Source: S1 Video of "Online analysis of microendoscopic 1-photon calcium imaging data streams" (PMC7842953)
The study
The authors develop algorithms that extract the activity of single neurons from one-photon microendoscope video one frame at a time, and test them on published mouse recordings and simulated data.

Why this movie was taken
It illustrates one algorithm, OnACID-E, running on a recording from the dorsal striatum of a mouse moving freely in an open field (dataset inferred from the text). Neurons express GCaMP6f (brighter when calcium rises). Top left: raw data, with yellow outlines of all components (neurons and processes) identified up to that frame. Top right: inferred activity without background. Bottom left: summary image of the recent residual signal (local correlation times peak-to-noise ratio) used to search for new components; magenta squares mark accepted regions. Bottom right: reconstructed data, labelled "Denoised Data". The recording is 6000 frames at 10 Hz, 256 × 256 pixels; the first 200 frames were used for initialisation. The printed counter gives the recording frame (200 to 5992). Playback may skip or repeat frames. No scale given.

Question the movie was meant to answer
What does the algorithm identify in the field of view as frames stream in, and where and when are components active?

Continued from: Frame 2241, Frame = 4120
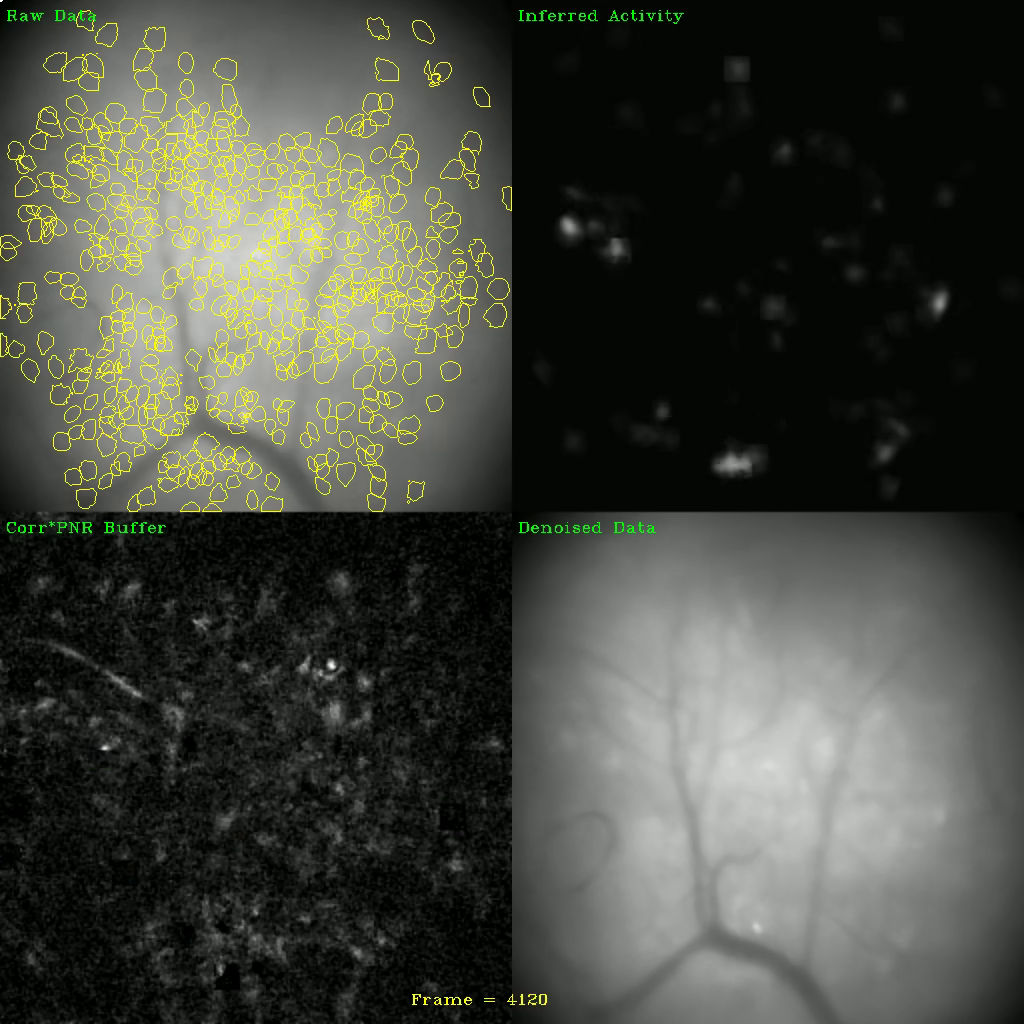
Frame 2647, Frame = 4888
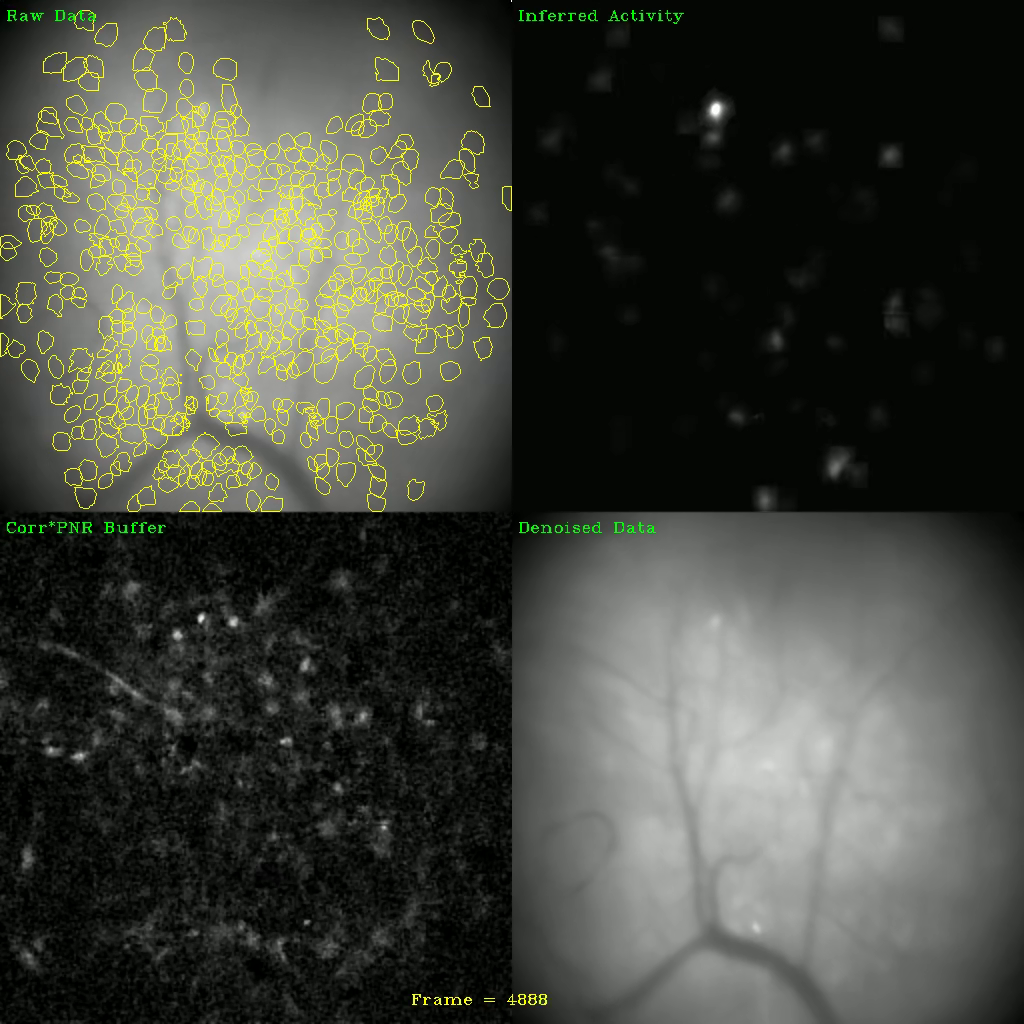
Over these 77 s the striatal population reuses known cells, singly, in pairs and in wider groups. The left-margin cell active at 4120 leads again at 4378, probably a fresh burst. Two upper neighbours fire together at 4506, activity thins by 4630, and scattered cells share it at 4764, including a row along the lower edge. By 4888 only one of the pair dominates, strongly enough to show in the reconstruction. Their activity therefore separates, which favours two cells over one neuron split in two.

Both cells of the pair also have compact residual spots at 4888, which probably mark misfit or slight movement, not new neurons. New outlines are few, mainly at the upper left and lower right, so most of this firing comes from components already found.

A residual line follows the left vessel at 4630 and 4764, then disappears, as expected of changing blood flow or movement. The recurring upper-central cell remains detectable at most sampled moments, so residual baseline is still possible.

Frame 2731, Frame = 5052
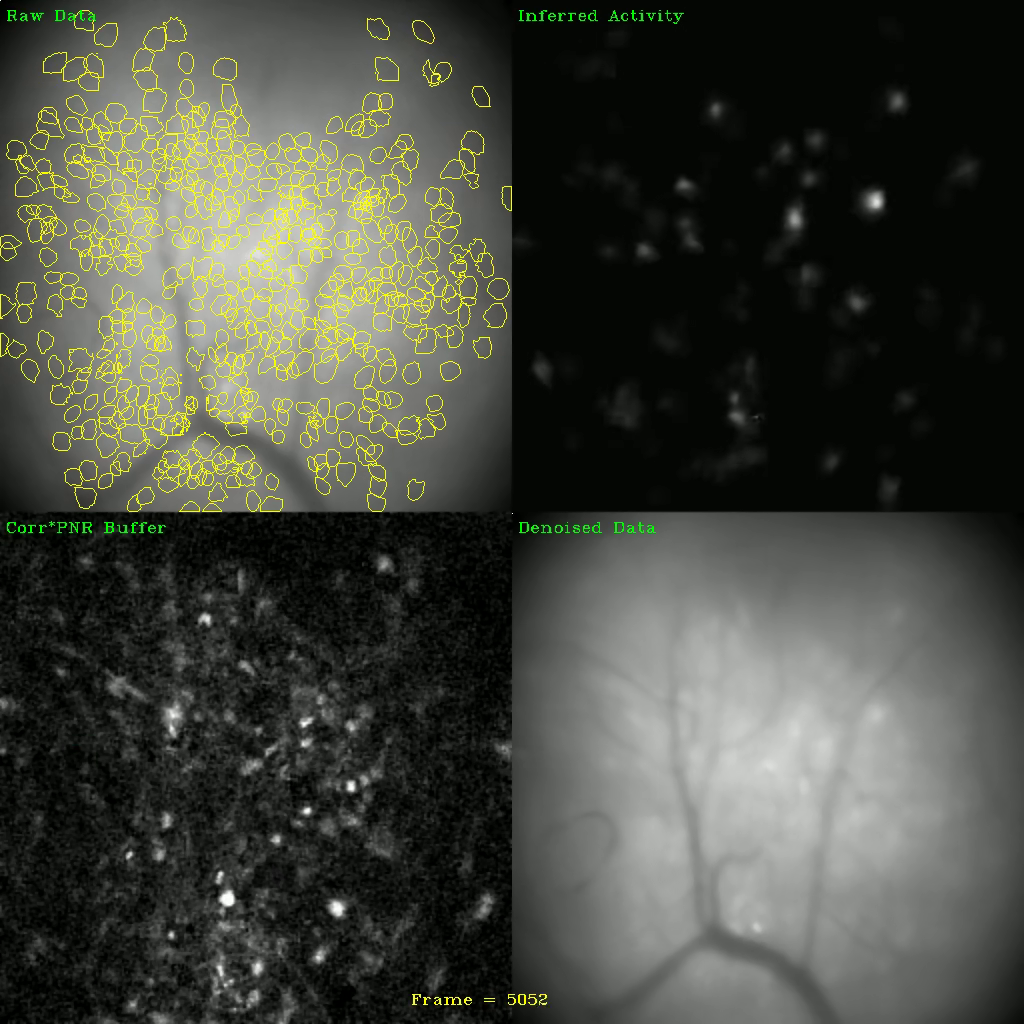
The striatal population moves from single strong cells into a sustained broad rise over these 16 s. The upper cell leading at 4888 dims by 4912, and by about 4946 its neighbour fires along with a stronger cell beside the left vessel. From about 4958 to 5052 at least ten components, and sometimes about twenty, are strong at every sampled moment, against a usual eight, with many weaker central and lower cells besides. Summed activity stays high for longer here than anywhere earlier, perhaps from shared input during a bout of movement, which the movie does not show. Within it the neighbour leads again at 4994 with a central cell, then the first upper cell returns by 5030. This exchange strengthens the case that the pair is two neurons. By 5052 a cell beside the right vessel leads.

The residual gains many compact spots from 4970, the brightest just above the trunk, where known neighbours are also active. Yet few outlines are added and no region is marked at 5052. Overlapping cells, imperfect fits or slight tissue movement probably explain many of these spots, though some could be unfound neurons.

A left-sided spot lasts from 4946 to 5030 and then goes without being visibly emptied, probably a past event leaving the summary window. The upper-left vascular streak weakens.

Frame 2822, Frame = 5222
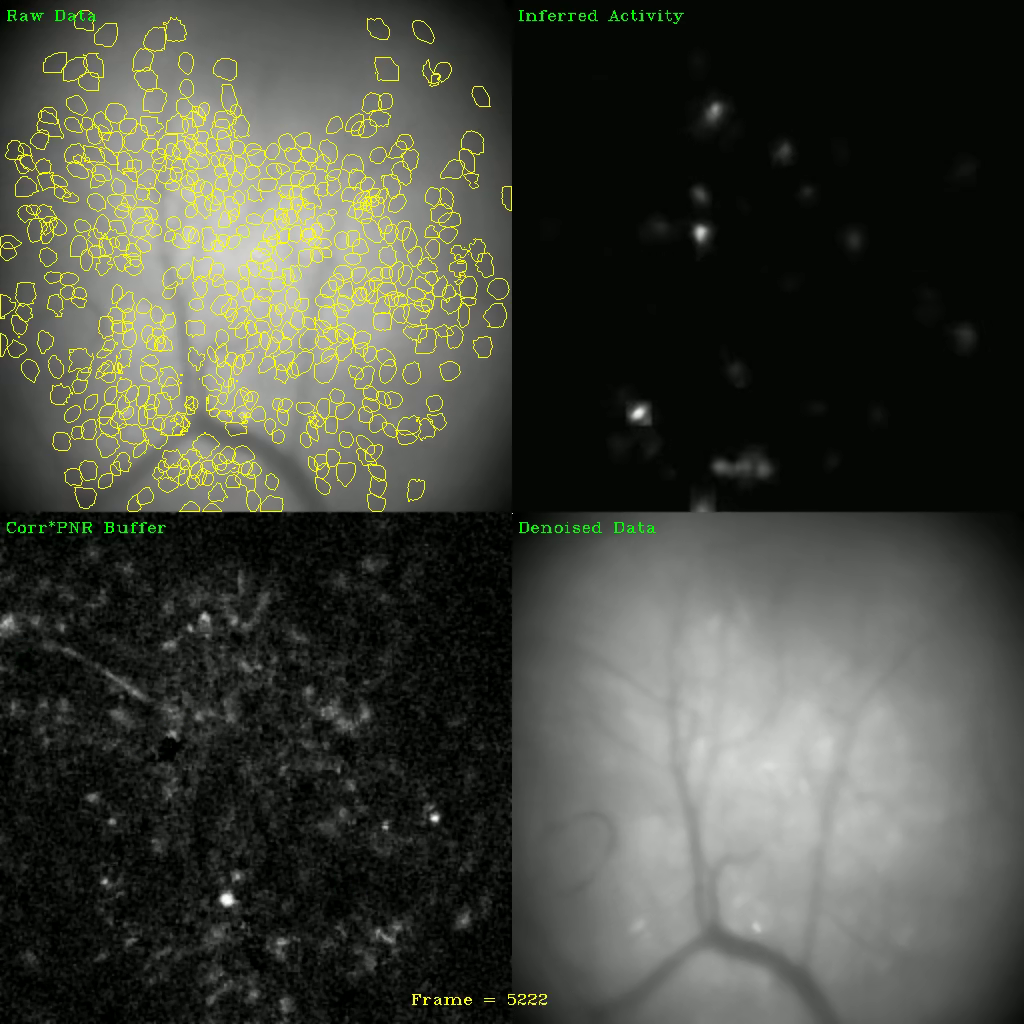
The long rise in striatal activity breaks up over these 17 s into single bursts, one last broad moment and then a near-lull. A cluster between the vessels leads at 5084. By 5106 two cells far apart, lower left and lower right, burst strongly enough to show in the reconstruction, and both are faint by 5142, as expected of brief firing and GCaMP6f decay. A cell above the trunk brightens from 5130 to a peak near 5164, probably from repeated spikes, while neighbours beside the left vessel join in and about fifteen components are strong. Only two remain strong by 5186. After weak activity at 5198, a different lower-left cell leads at 5222, along with a row near the lower edge.

The leader and a lower-edge component are square-edged, so they are probably freshly fitted and late firing is still exposing sources. A residual spot on the left vessel, bright at 5164, is emptied by 5198. The spot above the trunk stays unassigned, although most others fade as past events leave the window. The upper-left streak sharpens again, still consistent with vascular signal or movement.

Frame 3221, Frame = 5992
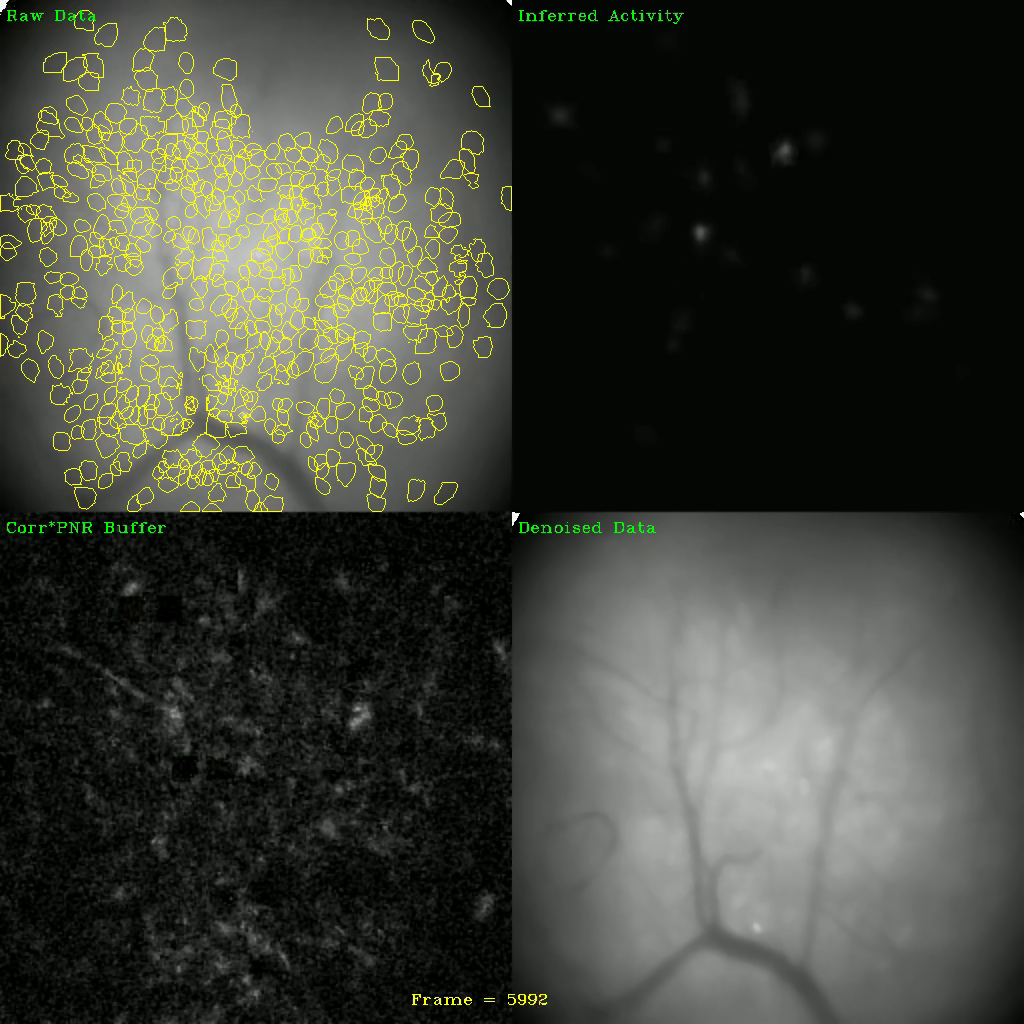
Striatal activity swings between near-lulls and broad recruitment over these 77 s, and the recording ends in a quiet phase. Few cells are active near 5350. By 5474 many share the activity, led by one at the left margin; activity is weaker near 5606, and upper-central cells lead near 5734. Scattered cells fire strongly near 5872, yet little remains by 5992, as expected when firing stops and GCaMP6f decays. Of the two clearest survivors, the one by the left vessel was dark at most moments from 5938 to 5970, so it fired anew. The upper-central one never went dark, so continual firing or residual baseline explains it better.

The spot above the trunk weakens but persists, and by 5872 it is emptied; added outlines there suggest a late-found neuron or a split known one. Of the bright lower-left spots at 5872, one is emptied by 5882 and the others fade unemptied. A component accepted near 5379 overlaps the edge of the vessel trunk, so some late pickups may be vascular.

Several hundred outlines now stand against about two hundred initially, but overlaps mean they are not a cell count. The upper-left streak remains, favouring vascular signal or movement. The steady point still lacks clear activity, favouring static fluorescence.

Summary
From other work, striatal spiny neurons rest hyperpolarised until strong cortical and thalamic input drives them to fire (PMC11057506). Spikes admit calcium, which GCaMP6f reports as a rise and a decay; here an isolated burst typically falls to about a fifth within 1.1 s. A small, changing subset is bright at most sampled moments across about 580 s (frames 200–5992), typically about eight strong components. Leadership passes between cells within seconds: the pair brightest at 200 is nearly gone by 212. Near-lulls (780–792, 2988, 5338–5350) alternate with broader recruitment (1792, 2276, 4110, 5474), most sustained from about 4958 to 5052, and the recording ends quietly. Known cells return, such as the left-margin cell at 454, 531, 588 and 1022, so firing reuses an ensemble rather than sweeping through it once. Firing also lets silent sources be found: outlines grow from about two hundred to several hundred, fastest over the first 80 s and slowly later, though some change is refitting of known shapes (394–404). Vessels absorb light and obscure cells. Diffuse glow follows resolved activity only loosely and can flash alone (1938), so it probably mixes out-of-focus neuropil with blood volume or axial movement; its decline across the recording is only about 4%.

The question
The movie answers this partly. The algorithm identifies mostly compact, soma-like components, densest across the centre and sparser at the margins (200 against 5992). Residual spots flare, regions are accepted and outlines follow (204–212, 272–280, 434–442); other spots fade about 10 s after appearing, as their event leaves the summary. Activity is clearly located and timed as brief, scattered or locally grouped bursts (1722, 4120, 5106). However, the identity of components is less certain: some are overlapping, fragmented or square-edged because newly fitted, and captures on the upper-left vessel (3372) and the trunk edge (5379) may be vascular. Processes are not convincingly distinguished from somata. Without traces, ground truth or behaviour, the movie cannot show how many neurons exist, exact spike times or links to movement.

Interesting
1. Neighbours sometimes light together (lower edge and left margin, 4120), but over the whole movie displayed activity is correlated only within about one to two soma widths (r about 0.3 falling to 0.02) and is near zero and flat beyond. Overlapping or split fits and scattered light therefore explain it at least as well as shared input. Published results disagree: co-activity is greater among nearby neurons in some work (PMC12844889) and independent of distance under sparse labelling (PMC11057506). Two-photon imaging with D1/D2 labels would test it. The upper pair that exchanged the lead between 4888 and 5030 is almost uncorrelated overall, so it is convincingly two cells.

2. Residual streaks repeatedly follow vessels (upper left throughout, from 200 to, faintly, 5992; trunk limb at 1722). The displayed frames stay aligned to within a fraction of a pixel, so whole-field lateral shift is an unlikely main cause; blood flow, vessel-diameter changes or local and axial movement remain. I am fairly confident that they are not mainly neurites. Compare them with calcium-independent illumination and a labelled plasma dye.

3. One upper-central component is lit at nearly every sampled moment, even in lulls, and its typical brightness about doubles from start to end, whereas most cells are dark most of the time. It could be a frequently firing spiny neuron, an interneuron or, perhaps more likely given the upward drift, unremoved baseline; confidence is low. Inspect its raw trace, then identify the cell by registered post hoc staining.

